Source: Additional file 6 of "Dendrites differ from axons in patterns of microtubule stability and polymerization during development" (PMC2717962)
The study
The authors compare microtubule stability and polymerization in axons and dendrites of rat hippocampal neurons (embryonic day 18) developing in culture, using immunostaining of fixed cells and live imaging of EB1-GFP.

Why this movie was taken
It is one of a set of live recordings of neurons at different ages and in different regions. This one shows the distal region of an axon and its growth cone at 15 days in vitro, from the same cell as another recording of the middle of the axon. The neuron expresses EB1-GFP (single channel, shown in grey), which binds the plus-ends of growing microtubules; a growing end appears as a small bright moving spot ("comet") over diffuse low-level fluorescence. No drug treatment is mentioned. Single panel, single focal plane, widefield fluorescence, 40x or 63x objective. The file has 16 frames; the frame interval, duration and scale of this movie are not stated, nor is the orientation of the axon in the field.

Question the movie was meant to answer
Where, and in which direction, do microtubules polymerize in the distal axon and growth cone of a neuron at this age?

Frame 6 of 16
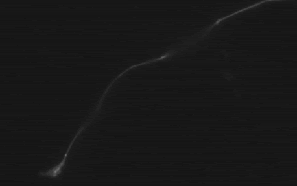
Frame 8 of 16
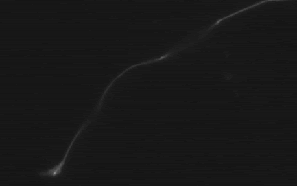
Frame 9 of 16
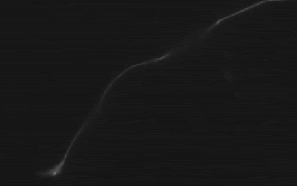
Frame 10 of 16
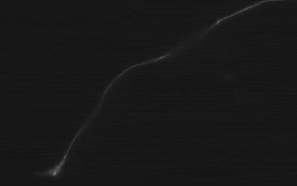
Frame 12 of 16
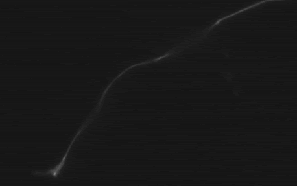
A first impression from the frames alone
EB1-GFP spots start three times from nearly the same place behind the growth cone. Seen: a compact spot appears at frame 5 (bright at frame 6), another at frame 9 and another at frame 16, all at almost the same point on a shaft that was otherwise smooth. The first moves slightly tipward and fades by frame 8. The second runs into the neck of the cone. The third appears while the second is still visible ahead of it, so it is not the second coming back. Known: growing ends can restart by rescue or arise by local nucleation, and EB1 loads only while an end grows. Inference: this point may be a preferred rescue or initiation site, such as the boundary between stable and labile microtubule, which would feed growing ends repeatedly into the cone. Three events are few, and chance or a cargo stopping place is not excluded.

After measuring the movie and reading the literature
Microtubule growth restarts at one axon spot
In one axon, three spots marking growing microtubule ends first appeared within a pixel of the same point just behind the growth cone, but only two are clearly separate starts, so whether the point is special is untested.

Where microtubules restart growth shows which parts of an axon's array are stable. The first reader noticed that in this 15-day axon, EB1-GFP spots seem to start three times at one point behind the growth cone.

What cannot be tested comes first. Rescue, a stable/labile boundary and a preferred site all need a lattice label, markers or longer recordings, and none exists for this cell. The only available repeat test, kymographs of three other movies, found no shared start within a pixel in 0 of 3; it is weak, because those axons are crowded or nearly free of tracked starts.

The observation itself holds. On the straightened axon, the spots are first seen at s=253.0 (frame 5), 253.9 (frame 9) and 253.6 (frame 16), with fit errors below 0.1 px. The first moves 1.3 px tipward and fades. The second runs about 8 px into the neck. The third appears with the second still about 8 px ahead, so it is a separate start. Peaks stand well above shaft noise. Nothing is seen arriving from upstream and the shaft keeps its width there, so a focus edge is unlikely.

The count is softer than it looks. Events 1 and 2 are separated by one dim frame, and an automatic tracker joined them; one pausing end would look the same. That leaves two firm separate starts of three appearances, in one axon. Chance agreement is then 3 to 10%, against 0.2 to 2% for three, after picking the pattern by eye. The third event has one frame and no measured direction. A brightness step at the site, which might have marked a labile segment, almost disappears in frames 1 and 8, so I do not use it as a boundary.

Regrowth from stable ends is my preferred reading, at about 40%. A stable domain from which a labile one elongates is the accepted picture of axonal microtubules, and the mid-axon comet here also stalls and moves on. But events 2 and 3 overlap, so a single end cannot explain all three; two neighbouring ends or a local nucleator is required. Chance with a distal bias is nearly as likely, at about 35%. A fixed flickering organelle is unlikely, since event 2 travels.

The paper reports density, direction and rate, with more events distally and almost all anterograde in mature axons. It leaves this recording out of Figure 6 and nothing was found in it on shared start points. What remains is a small, one-axon example of a known kind of behaviour.

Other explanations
1) Chance plus distal bias with 2-3 events: about 35%. For: P 0.02-0.10 under the stricter counts; pattern chosen by eye; 0 of 3 other movies repeat it; the paper finds more events distally. Against: sub-pixel agreement.
2) Local nucleation at a fixed nucleator (gamma-tubulin/augmin): about 15%. For: events 2 and 3 overlap in time; such nucleation exists in hippocampal axons. Against: no marker; not separable from two neighbouring stable ends.
3) Flickering fixed organelle or cargo stop: about 5%. For: event 1 moves only 1.3 px and event 3 has no measured motion. Against: event 2 travels from the same point.
4) Focus or visibility edge: about 5%. For: the mid-axon comet and the s=45 spot first appear at blurred-to-sharp borders. Against: constant width around s=253 and steady focus in time.
5) Noise, drift, repeated frames: excluded.
Cutting across these: events 1 and 2 being one end that pauses, dims for one frame and resumes. This leaves two starts, not three.

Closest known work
Nearest opened paper: PMC4837332: each axonal microtubule has a stable domain from which a labile plus-end domain elongates (citing Baas and Black 1990). Same: regrowth from a fixed stable end is expected. Left as new: only a live example, in 1 axon, of comets first appearing within a pixel of one point behind a mature growth cone.
PMC9550224 (opened): fly axons, reduced catastrophe towards the tip. Differs: no repeated single site in the passages read.
PMC3712912 (opened): p150Glued suppresses catastrophe in neurons. Differs: comet run lengths and rates, not start positions.
PMC4947180 (opened): gamma-TuRC and augmin nucleate microtubules in hippocampal axons. Differs: comet density and polarity, no fixed site in the passages read.
PMC7375809 (abstract only): organizing centre in the C. elegans dendritic growth cone. Differs: dendrite, endosome-associated.
PMC7280784, PMC13229199 (abstracts only): lattice repair sites promote rescue; not axons.
Memory lead only, not found in checks: comets starting and ending at presynaptic boutons.

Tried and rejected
Drift and repeated frames: none that matter. Focus edge in space or focus change in time: not at this site. Unseen upstream comet: none in s 226-250. Event 3 as event 2 coming back: rejected, both are in frame 16. Kink at the site: axis angle changes smoothly, 116 to 114 degrees. Permanent brightness boundary: my first reading, withdrawn, because the step is under 2 grey levels in frames 1 and 8. Repeated starts in S3, S5, S7: none within 1 px. Frame interval and pixel size are not given, so no speeds in um/s.

